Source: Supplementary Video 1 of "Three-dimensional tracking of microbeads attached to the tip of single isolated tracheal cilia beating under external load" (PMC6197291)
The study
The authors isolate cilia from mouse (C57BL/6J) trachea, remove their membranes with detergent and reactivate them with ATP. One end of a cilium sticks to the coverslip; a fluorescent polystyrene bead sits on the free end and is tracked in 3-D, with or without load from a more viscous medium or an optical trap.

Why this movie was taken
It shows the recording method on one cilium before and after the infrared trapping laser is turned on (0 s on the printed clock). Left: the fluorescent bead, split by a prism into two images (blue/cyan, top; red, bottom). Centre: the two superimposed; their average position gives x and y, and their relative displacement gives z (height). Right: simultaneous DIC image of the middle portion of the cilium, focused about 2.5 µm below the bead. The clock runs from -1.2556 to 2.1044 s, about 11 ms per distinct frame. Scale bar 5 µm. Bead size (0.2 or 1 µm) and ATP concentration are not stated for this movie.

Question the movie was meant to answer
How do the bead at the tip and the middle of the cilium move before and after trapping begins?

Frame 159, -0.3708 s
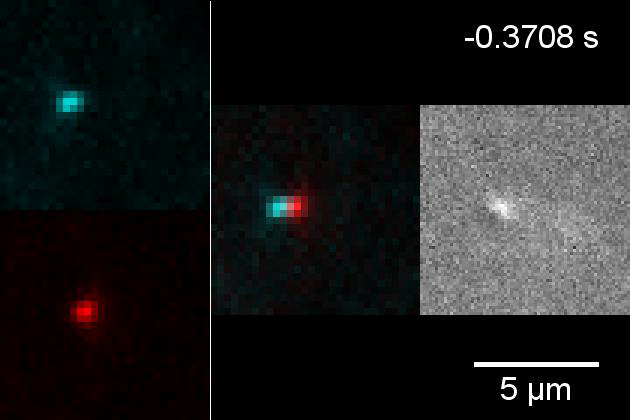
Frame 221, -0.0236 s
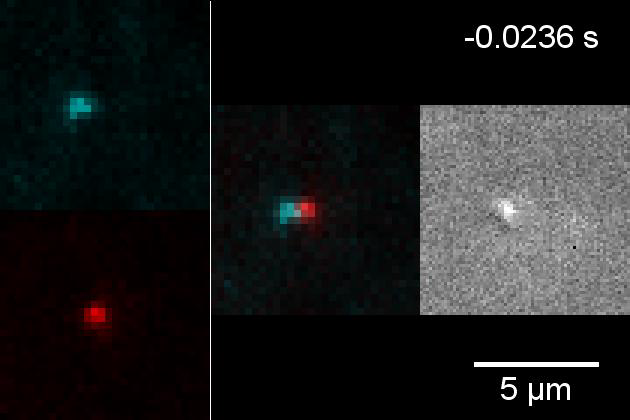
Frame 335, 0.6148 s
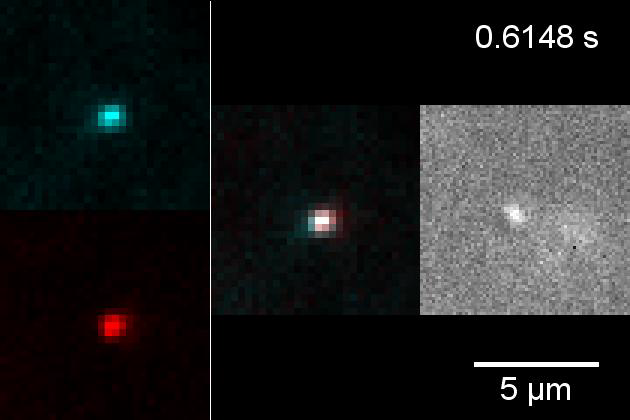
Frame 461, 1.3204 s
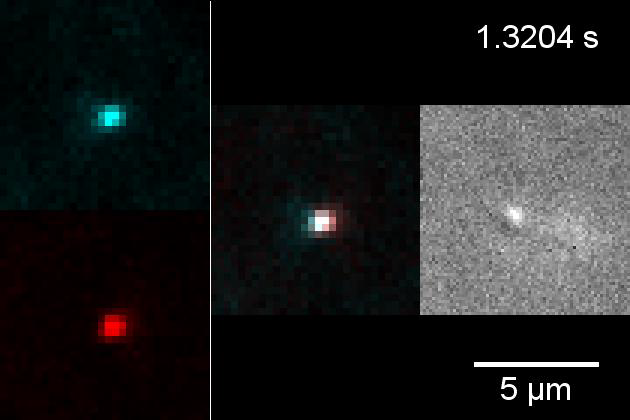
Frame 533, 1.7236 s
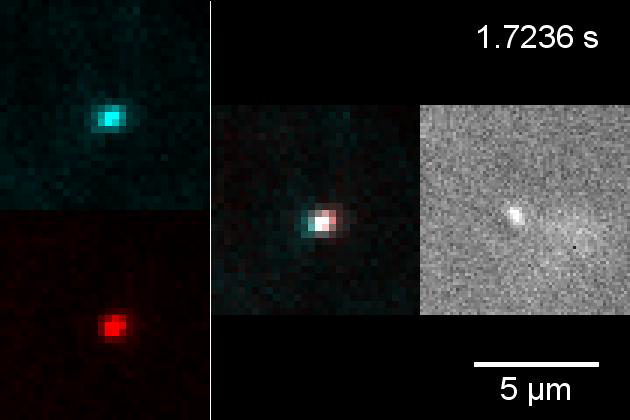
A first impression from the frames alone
The coupling between lateral position and height reverses sign under load. Frames: in the free beat, moving outward beyond upright closes the bead images, from about 0.6 to 0.7 µm apart near upright to 0.1 to 0.2 µm at the outward end. Under load, moving outward opens them, from about 0.1 to 0.45 µm, in every cycle. Established: the image separation encodes z, so if the widest gap near upright means a high tip, the free outward sweep lowers the tip and the loaded one raises it. The notes describe both patterns but not the reversal. Inference: the loaded beat is not a scaled-down free arc. With lateral movement clamped, the same drive may extend or unbend the shaft axially against a trap that is weaker in z. A rise of this kind would be work done along the cilium's length, which 2-D force estimates would miss.

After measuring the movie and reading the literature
Held cilium tip moves across its usual arc
In one cilium whose tip was held by a laser, all eight held beats we could measure slid in and out across the usual arc, so that moving outward went with rising instead of falling; this looks like the lengthwise oscillation the authors already reported, seen on a cilium that is leaning over, although height could not be calibrated.

What could not be tested comes first. The movie gives no height calibration, trap stiffness, trap centre or bead size, and shows one cilium trapped once; the other movie has no trap. Direction in degrees, force and cause are therefore inferred.

What is seen is clear. A tracheal cilium stuck by its base swings its tip along an arc: the height signal (gap between the two bead images) is wide mid-sweep and closes outward, r = -0.98 in the outer half of 4 of 4 full free beats. Once the laser holds the tip, outward movement opens the gap in 8 of 8 trapped beats (r +0.92 to +0.96). At the same positions the slope is -0.17 free and +0.77 trapped. Bead brightness follows the gap in both states and reverses against position as well; the mid-shaft moves in step. Image width did not help.

The likeliest reading is geometric. The trap holds the tip about 1.7 µm outward of the arc's top, where the shaft should lean outward. Motion along the arc there is outward and down; motion along the shaft is outward and up, whatever the height scale. In 7 of 8 trapped beats the top of the path sits at or just above the free arc, and in 8 of 8 the bottom sits well inside it, as if the tip were drawn toward its base. Whether the path is truly along the shaft is undecided: lean and path agree near 28° and 26° if the arc radius is 4 µm, but differ by 11° at 3.5 or 5 µm and by 20° at 6 µm.

Other results fit less well. The implied rise, 0.6-1.2 µm, is several times the paper's average; I find one peak per trapped beat (7 of 7), where the paper often sees two; and sideways motion is about 0.5 µm, where the paper says z only. An uneven or off-centre trap could deflect a sideways push upward, and up to about a fifth of the sideways motion could be optical crosstalk (inference).

The paper already reports that a trapped tip oscillates along the cilium's longitudinal axis on a nearly linear path, attributes it to bending, and plots it beside the free arc. There the trap lies near the apex, so no reversal shows. The reader's axial-drive idea is essentially the authors'; overlooked work is untested. What remains is a single-cilium example of a tilted trapped path. All five main figures were viewed; the images of Supplementary Figs 1-3 could not be displayed, so such a path may already be plotted there. Calibrated height with traps at the apex and on the recovery side would decide.

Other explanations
1. Lateral drive deflected by an anisotropic or off-centre trap (0.25). For: the paper quotes z stiffness about a third of xy (0.10 vs 0.29 pN/nm), large lateral motion remains, and the path is flatter than the predicted lean if the arc radius is 5 µm or more. Against: nothing measured excludes it; the low end inside the arc still needs the tip-to-base distance to shorten. 2. Vertical motion with prism crosstalk giving all the lateral motion (0.06); a minority share is likelier (about 0.3, not exclusive). For: the paper describes z-only motion; cyan and red images move 0.33 and 0.66 µm; trapped xy path at -8.5° (-9.5 to -7.6) against -10.8° free, toward the prism axis. Against: y moves too (dY/ds -0.17) while the gap has no y component; if motion stays in the beat plane the angle leaves about 20% for crosstalk (inference). 3. Height signal inverted or distorted by laser, bead rotation or a folded z curve (0.05). For: no calibration; PSF width is uninformative. Against: brightness-gap relation is similar and monotonic in both states, reverses against x, and the old relation returns on release. 4. A new axial drive whose work is overlooked (0.04): no force or work can be measured here, and the authors measured z force.

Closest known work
PMC6197291 (source, opened): nearest. Same preparation, same replacement of the arc by a lengthwise, nearly linear oscillation under a trap. Left over here: in 1 cilium trapped off the apex, the path is tilted, with about 0.5 µm of lateral motion, so the position-height sign is opposite to the free arc. PMC12517402 (passages opened): prism 3-D tracking of a bead on live Tetrahymena cilia; no optical trap on the tip. PMC7105448 (passages opened): optically trapped tip of non-motile primary cilia, thermal fluctuations, assumes no free axial movement in the trap. Titles/abstracts only: PMC3555913 (quantum-dot tip tracking of mouse respiratory cilia, no load) and PMC10310797 (dynein forces in dissected axonemes). Five searches gave no other x-z path of a trapped motile cilium tip.

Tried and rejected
Perpendicularity as a test: depends on an unfixed arc radius, downgraded to consistency. PSF width as a height cue: no consistent trend. Position-gap lag: none beyond one frame. Trapped-path hysteresis: 0.03 µm against 0.045 µm scatter, not claimed. Two peaks per trapped cycle: not found, 0 of 7. Bleaching: brightness does not fall. Force and work: not computed, calibration missing.

